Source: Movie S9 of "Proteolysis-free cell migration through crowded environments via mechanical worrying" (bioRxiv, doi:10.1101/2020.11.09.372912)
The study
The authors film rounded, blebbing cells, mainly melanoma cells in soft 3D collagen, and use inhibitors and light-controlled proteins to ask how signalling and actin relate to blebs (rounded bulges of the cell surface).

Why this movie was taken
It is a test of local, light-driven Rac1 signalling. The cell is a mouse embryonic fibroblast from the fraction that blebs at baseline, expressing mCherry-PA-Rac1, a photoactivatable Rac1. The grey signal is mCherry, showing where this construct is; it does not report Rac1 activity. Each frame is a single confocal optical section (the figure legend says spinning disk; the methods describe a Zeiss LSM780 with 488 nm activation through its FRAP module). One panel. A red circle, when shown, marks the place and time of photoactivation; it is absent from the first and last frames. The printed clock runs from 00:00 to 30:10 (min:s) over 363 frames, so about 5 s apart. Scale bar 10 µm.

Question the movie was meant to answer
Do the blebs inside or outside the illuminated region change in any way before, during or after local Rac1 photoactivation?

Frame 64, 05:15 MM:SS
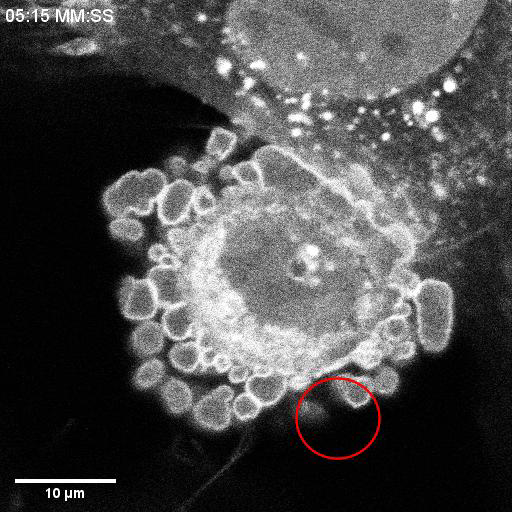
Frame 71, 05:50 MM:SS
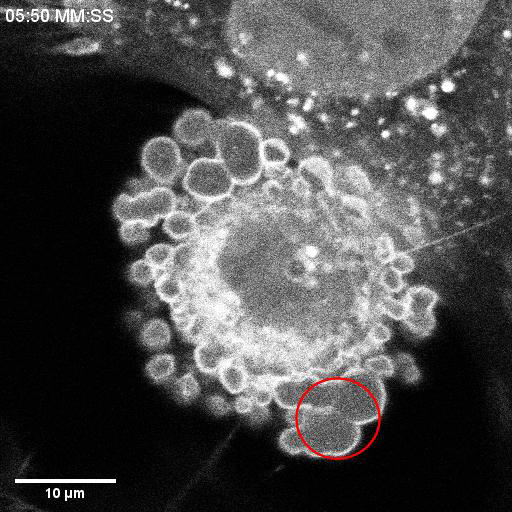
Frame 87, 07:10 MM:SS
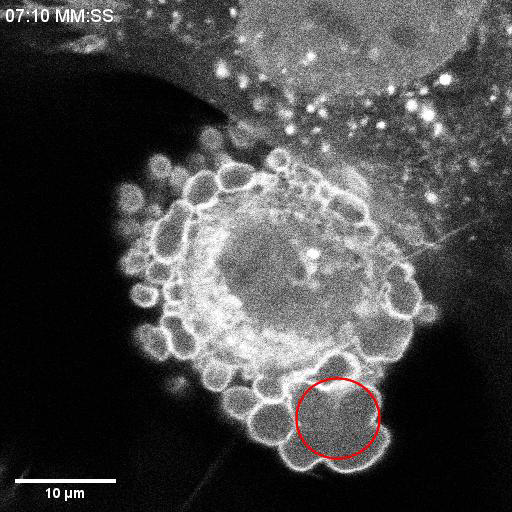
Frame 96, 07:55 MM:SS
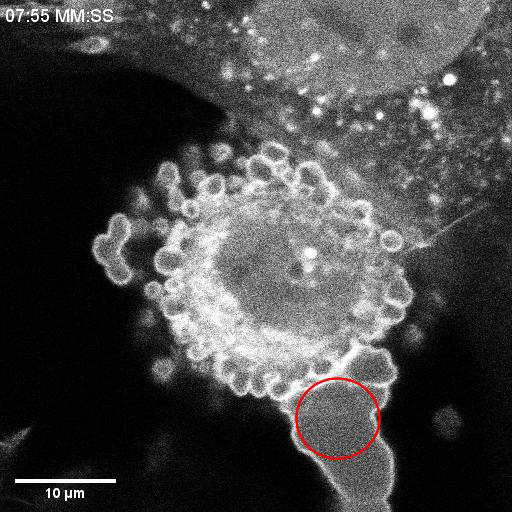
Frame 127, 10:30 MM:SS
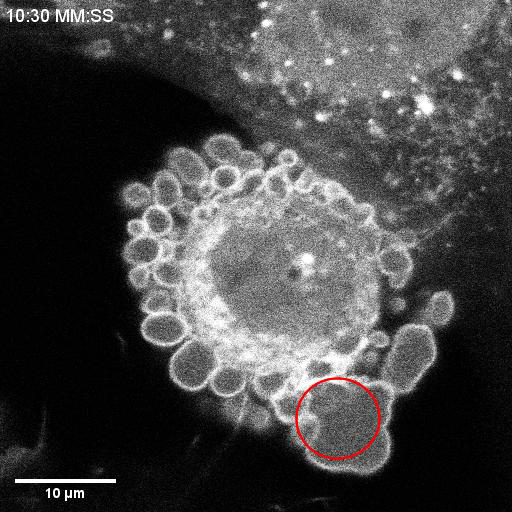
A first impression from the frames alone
Illumination is followed by a change in bleb organisation: separate short-lived blebs become a shared chamber whose base persists while outer lobes and tubes turn over. Seen: before light, blebs stay separate and large ones last about a minute. Within about 35 s of the light mark appearing, large lobes fill the site. By 07:10 they share a lumen, and the base then stays inflated through most of about 19 minutes of cycling, including three outward tubes. The notes' measurements give lit-sector bleb area of about 48 µm² before light and 119 µm² during it. Inference: Rac1 may act less on how often blebs start than on whether neighbouring blebs open into one another and whether their common base can close. A size-only description would miss this. Persistence is imperfect: the chamber shrinks at 20:40 and crumples at 21:30.

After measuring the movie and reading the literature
Lit blebs form a larger, longer-lasting shared cavity
At the one lit site in one cell, small short-lived surface bulges gave way to a large many-lobed cavity, inflated for over 11 minutes at a stretch while its outer lobes came and went, but larger lobes that overlap in time could produce this without any special effect on the base.

What cannot be settled comes first. This is one lit site in one cell, in one optical section, with no activity reporter and no dead-mutant control. Cause and mechanism are therefore untested here.

What is seen is a strong local change. Before light the site to be lit has a median largest lumen of 14 µm². Under light this is 75 µm², and 89% of frames hold a lumen above 40 µm², against none before and 4-9% in the four unlit sectors; afterwards the median is 21 µm². The paper reports this enlargement, with a no-construct control (Fig. 4I,J).

The first reader saw a change of organisation. Two parts hold at this site. Most lit lumen area is one compartment (share 0.54 before, 0.84 during), and its inner part outlasts its outer part: mean dwell is 154 s against 39 s. A base patch stayed inflated for 11.4 min; the longest compact lumens elsewhere or earlier lasted 140-250 s, though the 5 min before light limits that comparison.

Three parts do not hold. Blebs were not simply separate before light: 7 of 7 compact lumens of 30-60 µm² already had two or more lobes. There was no single 19-min base: by frame 248 the first chamber had shrunk to 19 µm² and a neighbour across a bright fold replaced it. And the 35 s latency cannot be trusted, because the image jumps across the whole field at both light transitions.

Does Rac1 hold the base open, beyond enlarging lobes? The evidence is mixed. At 11-13 µm, dwell rose from 30 to 89 s while the gap before reinflation stayed at 38 then 36 s, as the reader would expect. At 13-16 µm the gap fell from 39 to 23 s, as overlap would give. A model of independent overlapping lobes, each resident for 45 s, gives longest runs of 420 s (median) to 701 s (90th percentile), against 685 s observed. It was fitted to the site's own occupancy, so it shows only that overlap is enough. Against longer-lived lobes, smaller lit lumens were shorter lived than unlit ones. Septa both vanish (83-88) and form (242-248) under light. Collapse after light was not immediate: one tracked lumen lasted 23 frames past the mark.

The nearest paper opened, apart from the source, places Rac1 at the base of stable leader blebs, with retraction when it is activated at the tip (PMC13364714). I found no account of lobes sharing a light-sustained base, but the search was limited. My verdict: a refinement of a reported size effect, with a separate base mechanism open at about one in five.

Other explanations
1. Rac1 specifically stops a common base from closing or opens neighbours into one another (first reader), about 25%. FOR: in the 11-13 µm band dwell rose 30 to 89 s with the gap at 38 then 36 s; inner dwell is about four times outer; septa with free ends shorten in frames 83-88. AGAINST: at 13-16 µm the gap did shorten, 39 to 23 s; overlap gives the same run lengths; septa also form under light at 242-248; multilobed blebs precede light; one section cannot show opening.
2. Out-of-plane geometry: a septum enters or leaves the section. Likely for single events, about 5% as the main account; it does not explain the rise in size.
3. Light or heat without Rac1, about 2%: Fig. 4J shows about no size change in 11 construct-free regions; not tested for cavity lifetime.
4. Local asymmetry or contact with a fibre, about 5%: 0 of 4 unlit sectors show it, but there is one lit site; a bright fold or fibre splits the chamber from about frame 236.
5. Redistribution of cytoplasm from elsewhere, undetermined: some unlit tips drew in during light. It would add to the main account rather than replace it.
6. Segmentation: unlit large objects were often false merges (solidity 0.41-0.48), which inflates unlit size and works against the finding; lobe and lifetime counts used compact lumens.
The remainder is undecided.

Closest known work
Nearest: the source preprint 10.1101/2020.11.09.372912 (opened): same experiment and size effect. Left as new: a count of lumen sharing and base lifetime at one site; the paper reports unchanged duration for Tiam1.
PMC13364714 (opened): in confined A375M2 cells Rac1 activity is concentrated at the base of stable leader blebs; PA-Rac1 at the TIP, but not C450A, causes retraction. Same: Rac1 and bleb persistence. Differs: single leader bleb, opposite outcome of tip activation, no shared lobes.
PMC8253594 (opened): ADF plus cofilin-1 loss gives elongated necks; about 60% of such cells have blebs that never retract. Same: persistence set at the neck. Differs: no local Rac1.
PMC9337749 (opened): review; the passage read treats actin-polymerisation protrusion and blebbing as antagonistic.
PMC4029798 (not opened, abstract only): PA-Rac1 induces lamellipodial motility in PC-3 cells.

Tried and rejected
- Lobes per lumen over all segmented objects: rejected as false merges in unlit areas; repeated on compact lumens.
- The 203-frame link as one chamber: rejected after the identity check.
- Printed clock for onset and offset latency: rejected, image jumps at both transitions.
- 'Gaps unchanged, so only closure changes': true at 11-13 µm, not at 13-16 µm.
- 'Each lit lobe lives longer': not shown; smaller lit lumens lived shorter.
- Overlap as a null for persistence: it reproduced the long runs.
- Automatic detection of the mark in Movie 6 failed (wrong colour test); read by eye.
- After light the disc went from 1.4 compartments (frames 101-200) to 5.5 (311-330). This fits reversal, but shares the timing problem, and values late in light were already 2.4-3.1.

